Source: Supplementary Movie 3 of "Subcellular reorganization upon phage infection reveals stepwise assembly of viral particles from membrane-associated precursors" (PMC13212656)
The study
The authors use electron cryo tomography and fluorescence microscopy of Bacillus subtilis, with and without SPP1 infection, to ask where in the cell the parts of the virus are put together. One part is the portal protein gp6, which sits at a single vertex of the capsid and is the doorway through which viral DNA enters.

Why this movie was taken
It is the non-infected condition, to be compared with infected cells filmed the same way. Live B. subtilis carry a xylose-inducible gene for gp6 fused at its carboxyl terminus to the fluorescent protein mCitrine (green). No phage has been added, so no other viral protein is present. Cells lie on an agarose pad and are imaged by TIRF (illumination angle 68°), which mainly excites fluorescence close to the cell surface facing the glass. Single panel, 100 ms exposures, one image every 2 s for 1 min (31 frames). No clock or scale bar is printed; cell outlines are not marked.

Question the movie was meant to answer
How is the portal protein distributed near the cell surface without infection, and does its distribution change, or not, over a minute?

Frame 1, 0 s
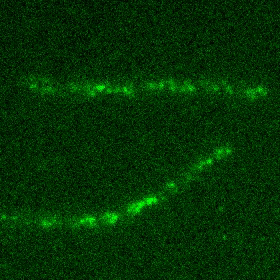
Two chains of Bacillus subtilis are making a single phage protein, the SPP1 portal gp6 fused to mCitrine, from a xylose-inducible gene. In an infection, gp6 works as a ring of subunits: the ring takes one capsid vertex as the procapsid assembles with scaffold and major capsid proteins, and DNA is later pumped through it. Here those partners are absent, so any pattern must come from gp6 itself, its tag or the host. The question is whether gp6 alone settles at fixed sites near the cell surface or keeps redistributing.

At this moment gp6 near the glass-facing surface is uneven. Along both chains it forms small patches and short stretches, several brighter in the lower chain, joined by fainter signal and broken by dim gaps. Some gaps probably mark septa or cells making less gp6, but without outlines I cannot assign them. Because TIRF excitation fades within a few hundred nanometres, a cell lifted slightly off the glass would also look dim.

A patch could be a cluster of gp6 rings held at the membrane, or cytoplasmic molecules caught passing close to it during a 100 ms exposure, with photon noise adding grain. One frame cannot separate these; persistence over the following seconds can.

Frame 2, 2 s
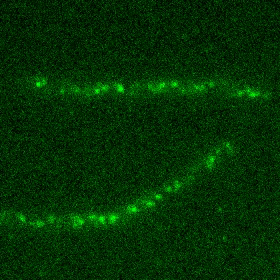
Gp6 redistributes within 2 s, which argues against most of it being held at fixed surface sites. In the lower chain, the bright continuous stretch near the bend gives way to separate spots, and the free end dims while a compact patch stands out just behind it. In the upper chain, a bright spot appears at one end. The chains, and two faint specks outside them, hold their places, so cell or stage drift is not the cause, and bleaching cannot create new bright spots.

gp6 is probably diffusing through the cytoplasm, in and out of the thin excited layer. Free monomers should blur during 100 ms, so the discrete spots hint at slower, larger particles, perhaps rings or groups of rings; purified gp6 is known to form 13-subunit rings. Chance crowding and photon noise could add to the spotting. A few places, such as beside the bend, are bright in both frames, but 2 s sampling cannot tell retention from replacement by other particles.

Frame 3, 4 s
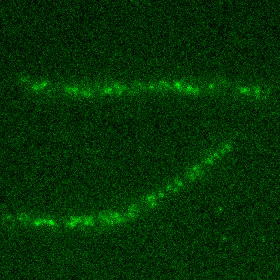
Gp6 keeps exchanging near the surface, and patches that looked distinct 2 s ago have not lasted. In the lower chain, the compact patch behind the free end fades while looser signal fills the previously faint stretch next to it. The separate spots beside the bend merge into a diffuse patch, and a dim stretch farther along brightens. Bleaching would not produce these gains. In this bacterium, a complex of about a megadalton, close to the size expected for a tagged 13-mer, diffuses at roughly 0.5 µm²/s (PMC8414670). That would carry it more than a micrometre along the cell in 2 s, so I cannot link a lost spot to a new one.

Some places change less. The patch at one end of the upper chain stays bright but changes shape, which fits either brief retention or refilling. Dim gaps beside it and near the chain's other end recur, perhaps because septa confine gp6 to individual cells. The two specks outside the chains remain in place, as truly immobile fluorescence should; most gp6 patches do not behave that way.

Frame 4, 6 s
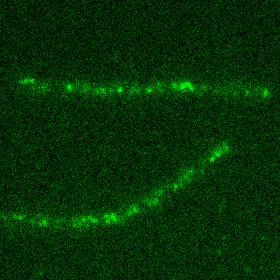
Gp6 keeps reshuffling, with gains and losses side by side, as expected if mobile particles move along the cell and between the deep cytoplasm and the excited layer. At the lower chain's free end, weak scattered signal gathers into a bright stretch with a fainter zone behind it. In the upper chain, the patch that had seemed retained near one end dims while the tip beyond it brightens. At the other end, the spot is lost and another appears nearer the tip. These could be short moves along the axis or unrelated particles, and 2 s sampling cannot tell.

The upper chain's central patch is the best candidate for slower exchange, but even there separate spots become one broad patch. Faint signal now enters the gap near that chain's far end, so the gap is not a fixed gp6-free zone, though a narrow septum could still lie within it. The two specks outside the chains are dimmer, perhaps through blinking or bleaching of a few fluorophores, but they have not moved, so they still argue against drift.

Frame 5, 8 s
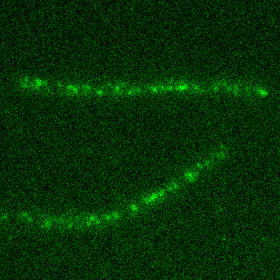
Gp6 keeps trading places without building up anywhere. At the lower chain's free end, the stretch that gathered by 6 s disperses to weak signal, so the pole held it only briefly. Farther back, diffuse signal gives way to a compact patch, and the neighbouring stretch toward the bend brightens. Some gp6 could have moved inward from the tip, but a septum between them would block that, and exchange with deeper cytoplasm would look the same.

At one end of the upper chain, the change of the last interval reverses: the tip dims and the patch behind it returns. That favours refilling over lasting retention, probably by mobile particles within one cell. The central patch shrinks but stays bright, and the spot at the opposite end persists with a slight shift. Slower exchange there remains possible, as does closer contact of those cells with the glass.

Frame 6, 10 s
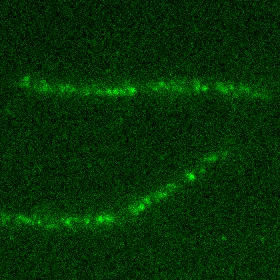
Gp6 keeps exchanging within seconds, and the upper chain's two candidates for slower exchange now fail. The central patch gives way to weak, scattered signal, and the spot at the far end is lost, leaving a faint trail. Close contact with the glass cannot by itself explain patches that come and go this fast.

In the same chain, a neighbouring stretch fills with gp6 up to an abrupt edge, beyond which lies a narrow dim gap. A gap was there at 8 s too, and another recurs at the lower chain's bend. These may be septa, with gp6 mixing inside each cell but not crossing between cells.

One place in the lower chain behaves differently: the compact patch behind the free end stays put and tightens while the signal around it rearranges. It could be a larger, slower gp6 assembly or one briefly held near the membrane, but refilling by other particles is still possible after a single interval.

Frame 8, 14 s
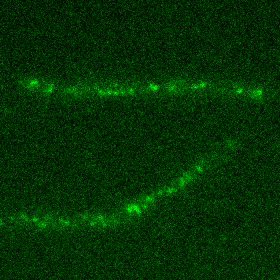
Gp6 now releases its best candidate for a held site. The compact patch behind the lower chain's free end stays in place through 12 s, then is gone by 14 s, leaving an elongated stretch on one side and a weaker spot on the other. Retention or refilling thus lasted only a few seconds there. A large gp6 assembly could have drifted or left the excited layer, but I cannot link it to either neighbour.

Elsewhere turnover is faster. A bright cluster in the lower chain appears at 12 s and disperses by 14 s, while two spots form near the upper chain's far end as the stretch behind them empties. A spot in that chain's farther half recurs at nearly the same place from 10 to 14 s, changing brightness, so brief retention remains possible.

The upper chain's narrow gap persists in blurred form, still fitting a septum. The bend gap partly fills with weak signal, so its earlier reading as a septum is less secure.

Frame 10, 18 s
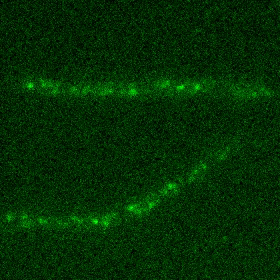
Gp6 keeps exchanging within seconds, but it appears to do so inside compartments. Next to the lower chain's bend, gp6 stays plentiful from 14 to 18 s while its arrangement changes: a compact cluster becomes a short row, then looser signal with two brighter points. Steady local abundance with changing detail fits mobile particles in one cell better than a bound assembly. Exclusion from the nucleoid could favour such a cell end, but closer contact with the glass or higher expression would also keep it bright.

This patch stops sharply at the bend gap at 16 and 18 s, so the septum reading I weakened at 14 s recovers. Farther toward the free end, a second gap that gp6 covered at 14 s is dim again at 16 and 18 s. The same place was dim from 8 to 12 s, just inside the compact patch, so the gap returns to one position, as a second septum would make it. Chance thinning of gp6 there remains possible.

In the upper chain, the two far-end spots give way to diffuse signal by 18 s, and the spot near its middle is lost by 16 s.

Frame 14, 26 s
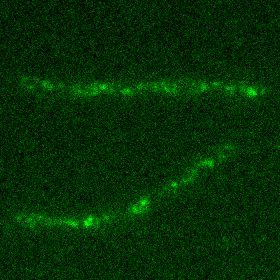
Gp6 remains mobile, but abundance is steady in one place: beside the lower chain's bend, on the free-end side. That patch is present in every image from 18 to 26 s, changing from an extended row to a compact cluster, and stops at the bend gap, which blurs at 22 s without filling. This strengthens the septum reading, with gp6 mixing on one side of it. Slow exchange of a larger assembly there remains possible.

Toward the free end, gp6 thins by 20 s, forms bright clusters at 22 s while the tip empties, then returns to the tip at 24 s. These clusters end at the second gap through 24 s; by 26 s moderate signal lies across it, so sparse gp6 could explain that gap as well as a septum. Between the second gap and the bend patch, gp6 thins to its lowest level at 24 s and recovers mainly as a spot near the gap by 26 s. One stretch can thus empty while its neighbours stay full.

In the upper chain, the gap before the far end lasts through 24 s, then spots occupy it at 26 s. That gap was therefore probably a wide region of few gp6 particles, though a narrow septum could lie within it.

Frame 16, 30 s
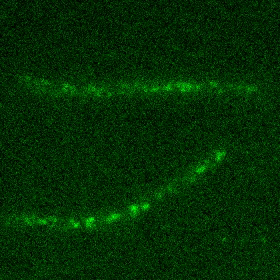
Gp6 now gathers on the far side of the bend gap too, which sharpens the case for a septum there. The patch on the free-end side loosens by 28 s and forms two adjoining spots by 30 s, so gp6 stays abundant there while its arrangement keeps changing. Meanwhile weak signal enters the gap's opposite side at 28 s and forms a bright patch by 30 s. Only a narrow dark break remains, so most of the earlier wide gap was a stretch with little gp6 rather than a barrier. A thin septum probably lies within that break, but without outlines I cannot confirm it.

At the free end, gp6 thins by 28 s, then reappears as two clusters, one at the tip. The upper chain's far-end spot breaks into a short row and fades as a broader cluster gathers farther back. Halfway through the minute, gp6 shows no lasting build-up at the chain ends. The clearest place where it stays plentiful is beside the bend, and even there no fixed spot persists.

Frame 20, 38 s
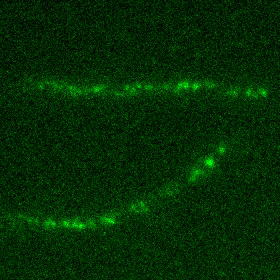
Gp6 stays mobile, but near the lower chain's free end it now remains plentiful for several seconds while its internal pattern changes. A compact cluster at 32 s becomes a long bright stretch at 34 and 36 s, then two separate patches by 38 s. The tip empties, then regains a spot at 36 s. Mobile particles sharing one cell could do this, as could a few slower assemblies; exchange between tip and stretch is possible, but no particle can be linked across frames.

From 34 to 38 s this stretch ends at nearly the same place on its inner side, where the second gap lay before, with only weak signal beyond. A septum there regains support. At the bend, the break looks shallow at 32 s because gp6 thins on both sides rather than entering it; it stands out clearly again by 36 s, still fitting a thin septum.

In the upper chain, a bright spot near the middle at 32 s is gone by 34 s, while the far end stays weak before gaining spots at 38 s.

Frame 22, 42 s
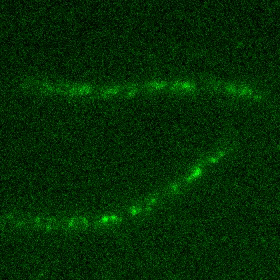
Gp6 keeps mixing, and the lower chain now looks more clearly divided into compartments. The break on the inner side of the free-end stretch stays in nearly the same place from 38 to 42 s while gp6 rearranges on both sides. Toward the free end, two patches merge into a loose one at 40 s, then tighten into a compact patch with two spots nearer the tip. Toward the bend, a patch and weak haze become a row, then separate spots. The bend gap also persists. Both breaks probably hold septa, with one cell between them in which gp6 spreads without settling, but dim gaps alone cannot prove this.

In the upper chain, one patch stays near the same place but changes shape, so gp6 is either refilling there or exchanging more slowly. The far-end spots persist at 40 s, then give way to weaker signal farther back by 42 s, so this end again fails to retain gp6.

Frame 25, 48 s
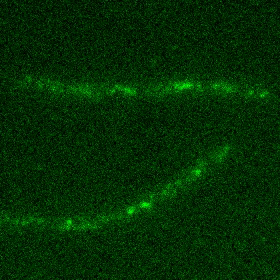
Gp6 continues to exchange along the lower chain, while the two breaks I took for septa at 42 s largely hold. Toward the free end, separate compact spots at 44 s loosen into one stretch at 46 s, then become a single spot plus a diffuse patch nearer the tip by 48 s. Over that last step, weak haze enters the inner break, but it stays dimmer than the gp6 on either side, so a thin septum remains plausible there. The bend gap stays clear through 46 s, then looks shallower and carries weak signal. The gp6-rich patch on its side away from the free end lasts until 46 s and is nearly gone at 48 s, which lessens the contrast and argues against stable anchoring there.

In the upper chain, one patch stays bright from 42 to 48 s while repeatedly changing shape, again fitting either local refilling or slower exchange. The wide gap beside it at 42 and 44 s holds a patch by 48 s, so gp6 can occupy much of that region.

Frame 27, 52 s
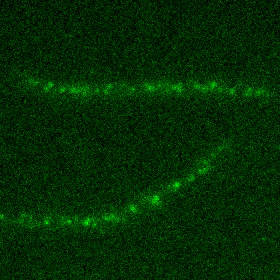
Gp6 now spreads into many smaller spots along both chains, with no patch dominating. In the upper chain, the patch that stayed bright from 42 to 48 s breaks into a row by 50 s, then two spots joined by haze at 52 s. That weakens the case for a slow assembly there and favours local refilling by mobile particles. The patch occupying the neighbouring gap at 48 s loosens by 50 s, and by 52 s gp6 there is concentrated in a spot on the side nearer the chain's middle.

In the lower chain, the patch on the far side of the bend, nearly gone at 48 s, is back at 50 s and remains at 52 s. Gp6 can thus repopulate a place it has just left, and a narrow break still separates it from the free-end side, as a septum would. Toward the free end, a compact spot recurs with only a slight shift from 50 to 52 s: perhaps one slow particle, or a replacement. The tip gathers a spot and loses it again. Bleaching may contribute to the weaker peaks, but cannot create the new spots.

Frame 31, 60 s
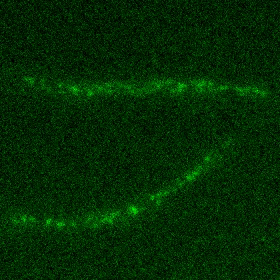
Gp6 ends the minute still exchanging, and no single spot has kept its place for more than about 10 s. Near the lower chain's free end, the 52 s spots disperse by 54 s as a spot appears by the tip; the tip signal then loosens and is weak by 60 s. Farther back, a patch stays near one place from 56 to 60 s but changes from compact to elongated, fitting refilling or a slower assembly passing through. It overlies the second break at 58 s, yet that place was dim in most images, so a septum there, perhaps not fully closed, remains plausible. The break at the bend blurs at 54 and 56 s and returns, so a septum there remains likely.

In the upper chain, the narrow gap near the middle is clear at 54 s and hazy by 58 s. It too was dim in most images.

Gp6 has not built up at the chain ends, but beside the bend and in one stretch of the upper chain it stayed above its chain's average in nearly every image. Fluorescence has fallen by roughly a quarter, probably through bleaching.

Without other phage proteins, gp6-mCitrine thus behaves mainly as mobile particles, probably free oligomers, with no evident stable host anchor. Lasting foci in infected cells would suggest capture by viral partners or an infection-made structure.

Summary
*B. subtilis* makes the SPP1 portal protein gp6-mCitrine here without the scaffold and capsid proteins that would build it into a procapsid. Gp6 behaves as a mostly mobile protein that probably enters and leaves the thin layer excited near the glass. At 0 s it forms uneven patches along both chains, and within 2 s these rearrange while the chains stay in place. The most promising held sites fail: a compact patch near the lower chain's free end lasts from 8 to 12 s and is gone by 14 s, and an upper-chain patch bright from 42 to 48 s breaks up by 52 s. Gp6 is lost from some places and returns to them, as on the far side of the lower chain's bend between 48 and 50 s. The dim break at the bend persists all minute, blurring briefly, probably because a septum confines gp6 to separate cells. By 60 s gp6 is still patchy along both chains, about a quarter dimmer overall, probably through bleaching. The spots may be gp6 rings, but their size was not measured.

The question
The movie largely answers this. Near the surface, uninfected cells hold gp6 in many small patches along their length, with no single dominant focus. Once each chain's steady unevenness is removed, the pattern's correlation is only about 0.2 after 2 s and near zero by 6 s, whereas the overall patchy distribution at 60 s resembles that at 0 s. This argues against most gp6 being stably anchored. In the companion film of infected cells (Supplementary Movie 4), by contrast, three bright foci stay in place for the whole minute beside dimmer, shifting gp6. Sampling every 2 s cannot always distinguish replacement from slow retention, and neither diffusion nor membrane binding was measured.

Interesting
First, gp6 recurs beside the bend break, often on both sides. On the free-end side it is above the chain's average in nearly every image, about 1.5 times on the whole, although its detail keeps changing; one stretch of the upper chain does the same. If the break is a septum, the bend sites are cell ends, where nucleoid exclusion could favour large particles, as reported for a large enzyme capsid in *B. subtilis* (PMC8414670). Weak retention or closer glass contact could also explain it. I am confident of the recurrence and unsure of the cause. DNA and membrane stains, a free-mCitrine control and FRAP would test this.

Second, gp6 often appears as discrete spots rather than even haze, which could mean slow oligomers or tag-driven clusters. The fluctuations are several times larger than the background noise, but chance crowding could contribute. My confidence in oligomers is low to moderate. Millisecond tracking, photobleaching step counts, an assembly-defective gp6 and a different tag would separate these.

Third, gp6 seems to mix within compartments but not across the bend. I am confident of the break, less so of a barrier. A second break toward the free end is dim in about 25 of the 31 images, but gp6 overlies it at 14 and 58 s, so a septum there is plausible rather than established. A gap near the upper chain's middle recurs similarly. A membrane dye would locate septa, and bleaching one compartment while watching its neighbour would test exchange.

